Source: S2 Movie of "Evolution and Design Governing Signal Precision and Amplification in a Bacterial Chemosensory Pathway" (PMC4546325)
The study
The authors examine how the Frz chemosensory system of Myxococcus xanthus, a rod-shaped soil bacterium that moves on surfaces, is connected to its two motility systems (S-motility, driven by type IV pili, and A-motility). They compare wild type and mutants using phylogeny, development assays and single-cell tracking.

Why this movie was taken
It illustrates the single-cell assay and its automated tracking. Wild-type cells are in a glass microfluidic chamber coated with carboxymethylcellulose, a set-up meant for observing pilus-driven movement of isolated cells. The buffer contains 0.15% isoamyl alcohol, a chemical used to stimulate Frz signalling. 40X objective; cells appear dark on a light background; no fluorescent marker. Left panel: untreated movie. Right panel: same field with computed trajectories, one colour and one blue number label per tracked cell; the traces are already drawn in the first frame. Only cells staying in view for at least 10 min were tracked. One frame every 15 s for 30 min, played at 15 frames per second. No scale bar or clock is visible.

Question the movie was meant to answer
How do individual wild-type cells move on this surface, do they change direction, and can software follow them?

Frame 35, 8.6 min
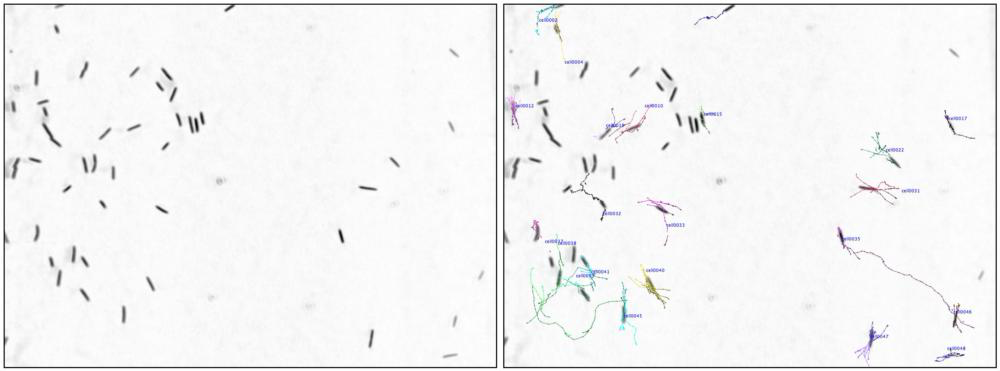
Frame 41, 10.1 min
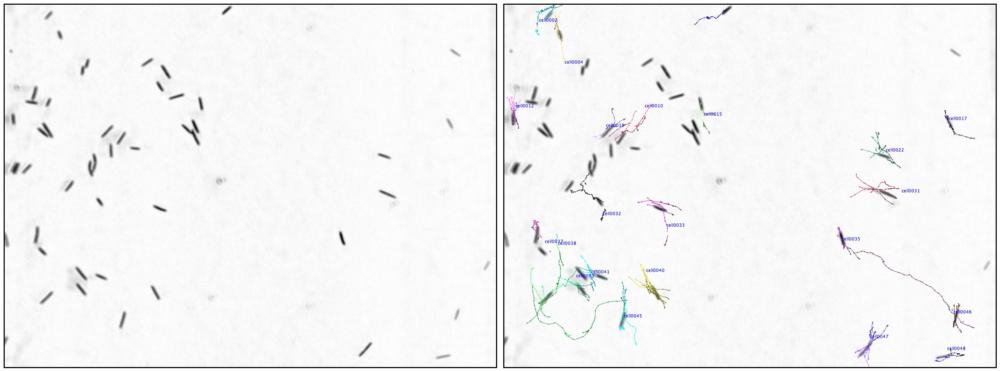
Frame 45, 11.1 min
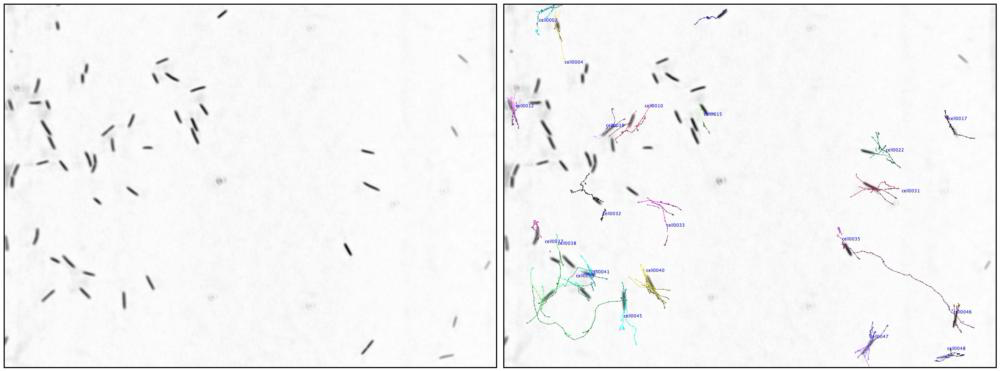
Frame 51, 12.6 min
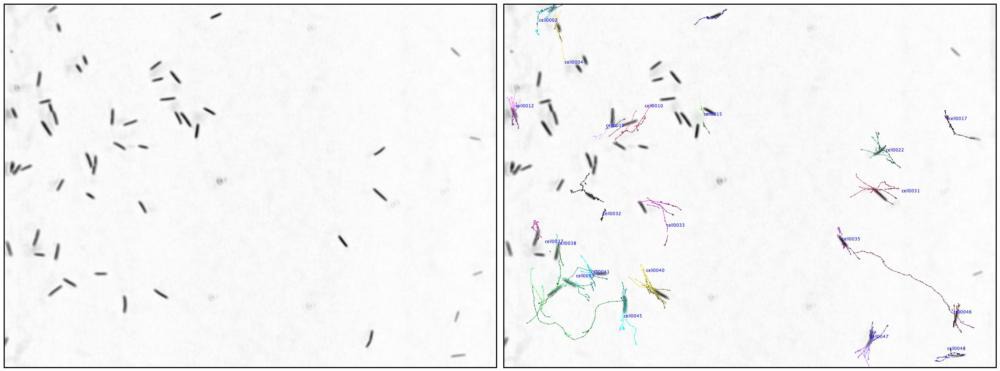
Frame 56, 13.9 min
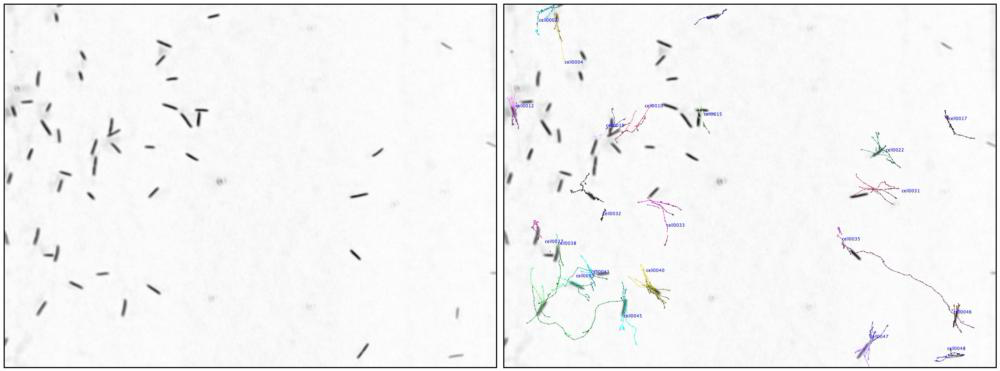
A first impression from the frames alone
A nearly stationary long rod kinks at mid-length and becomes two short rods: probable cell division caught in the assay. Frames: one long rod stays in place from 0 to about 8.6 min. It looks kinked near its middle by about 7.6 min, appears as two offset segments at 9.3-10.1 min, and is two clearly separate short rods, each roughly half the original length, by 12.9-14.4 min. By 15.4 min they are farther apart. My notes missed this. Inference: the last step of division, with both daughters freed by about 13 min. The mother hardly glided beforehand, while at least the upper daughter then moves away along the shared axis. Division creates two new poles, so this is a natural single-cell test of which pole (old or new) gets active pili first, and of whether Frz-driven switching is paused during cytokinesis. Two cells lying end to end from the start remain an alternative.

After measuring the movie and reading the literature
Nearly stationary Myxococcus rod divides into two cells
In the wild-type movie one long, almost motionless bacterium, already pinched at its middle, splits into two half-length cells that then move off, and four more such divisions were found in the three movies of the paper.

The first reader was right: a wild-type cell finishes dividing. Limits first. The pinch is there from frame 1 and does not deepen before the split, so for this cell only the end of division is seen, and membrane fission itself is not resolved.

The long rod keeps one outline and a length near 21 px for the first 7 min. Its central dip in darkness is about 0.25, beyond the 99th percentile (0.19) of other long rods. From frame 30 it hinges at the pinch. At frames 36-37 (about 9 min) the cleft opens, the halves shift and touch again, and from frame 45 (11 min) there are two rods of 10.7 and 10.5 px, adding up to the mother. No other cell joins. The label 'cell0004' belongs to a neighbour and the dividing cell has no drawn path.

The event is not unique. The three movies hold five divisions: two wild type, one aglQ, two romR. Daughter lengths add up in five of five. The second wild-type rod is the most telling: its notch starts at the ordinary level (0.03), grows to 0.09-0.14, and the rod splits at frame 110 into 10.4 and 10.6 px. That makes the rival of two cells lying end to end unlikely.

Is there a motility lesson? All five dividing rods were slow, each below the 5th percentile of its movie, and the second wild-type rod slowed from 1.19 to 0.3-0.4 px per frame as its notch grew. But cells that stay put are the ones that can be followed to division, and at least six notched rods moved freely. A pause tied to division is possible, not shown, and its cause is untested. Frz switching during cytokinesis cannot be judged in rods that hardly move.

Two further ideas did not survive. Only one of six daughters first moved new pole ahead; five left old pole first. Sibling movements were correlated in the wild-type pair (0.60) but not in the aglQ (-0.44) or romR (0.19) pair.

The source paper does not mention division in text, Methods or the figures opened (Figs 4, 7, S8, S9). Mid-cell division of M. xanthus is well documented, including arrival of the pilus secretin at the new poles during and after cytokinesis. The finding is real and correctly read, but ordinary. What remains fresh is a small set of 15 s recordings of motile cells through division.

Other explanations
Two separate cells lying end to end from frame 1 (about 3%). For: notch present from frame 1; a just-cleaved pair looks the same. Against: central joint, equal halves, collinear for 7 min; and in the second WT rod the notch starts at the ordinary level and grows.

A second rod gliding in or crossing (<1%): no such cell before the split and no doubling of darkness.

Focus, drift or splicing (<1%): fixed debris moves about 1.3 px over 120 frames and the daughters persist.

Bending without separation: excluded, rods are 25 px apart at frame 61.

For the stillness: a pause tied to division, sticking to the surface, or selection of cells that stay. Not separable here.

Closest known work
PMC10653833 (opened), nearest: time-lapse of M. xanthus cytokinesis with PilQ-sfGFP. About 20% of cells show faint PilQ at mid-cell before completion; it is reliably visible at new poles on average 20 min after. Same: division and pilus machine at new poles. Differs: fluorescence in ΔgltB strains, and no daughter paths in the passages read.

PMC11255338 (opened): DmxA and a c-di-GMP burst at the division site give symmetric daughters with correct motility. Same: division tied to motility proteins. Differs: frames every 5-30 min, motility assayed separately.

PMC7993993 (opened): Pom system and mid-cell constrictions; WT 8.0 ± 1.8 µm; non-motile mglA deletions used for long time-lapse. Same: mid-cell division. Differs: no motility.

PMC4731782 (opened): single-cell pilus motility, no match for division terms.

Left as new: only 15 s records of motile cells through division, 5 events, and the untested slowing. Eight searches found no such record.

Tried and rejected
Sibling co-movement as a sign of a tether: correlation 0.60 in the WT pair, top 1-2% of pairs, but -0.44 in aglQ and 0.19 in romR. Dropped: 1 of 3 pairs.

New pole leading early: 1 of 6 daughters. Pole identity in the upper aglQ daughter is unsafe after its turns of 48° or more.

First notch measurement, frames 1-11, was contaminated by a neighbour; redone.

High-threshold daughter tracks in frames 36-53 merged or swapped the cells; only tracks from frame 45 used.

First population tracker returned nothing; rerun. Ranking the mothers in that table failed for WT and romR because the shape filter dropped them; measured directly.

Long rods slower in general: no clear trend with length.

Stage drift or flow: debris steady, median displacement of other cells about 0.6 px in frames 48-53.

First crop for the second WT division was misplaced and empty; repeated and found.

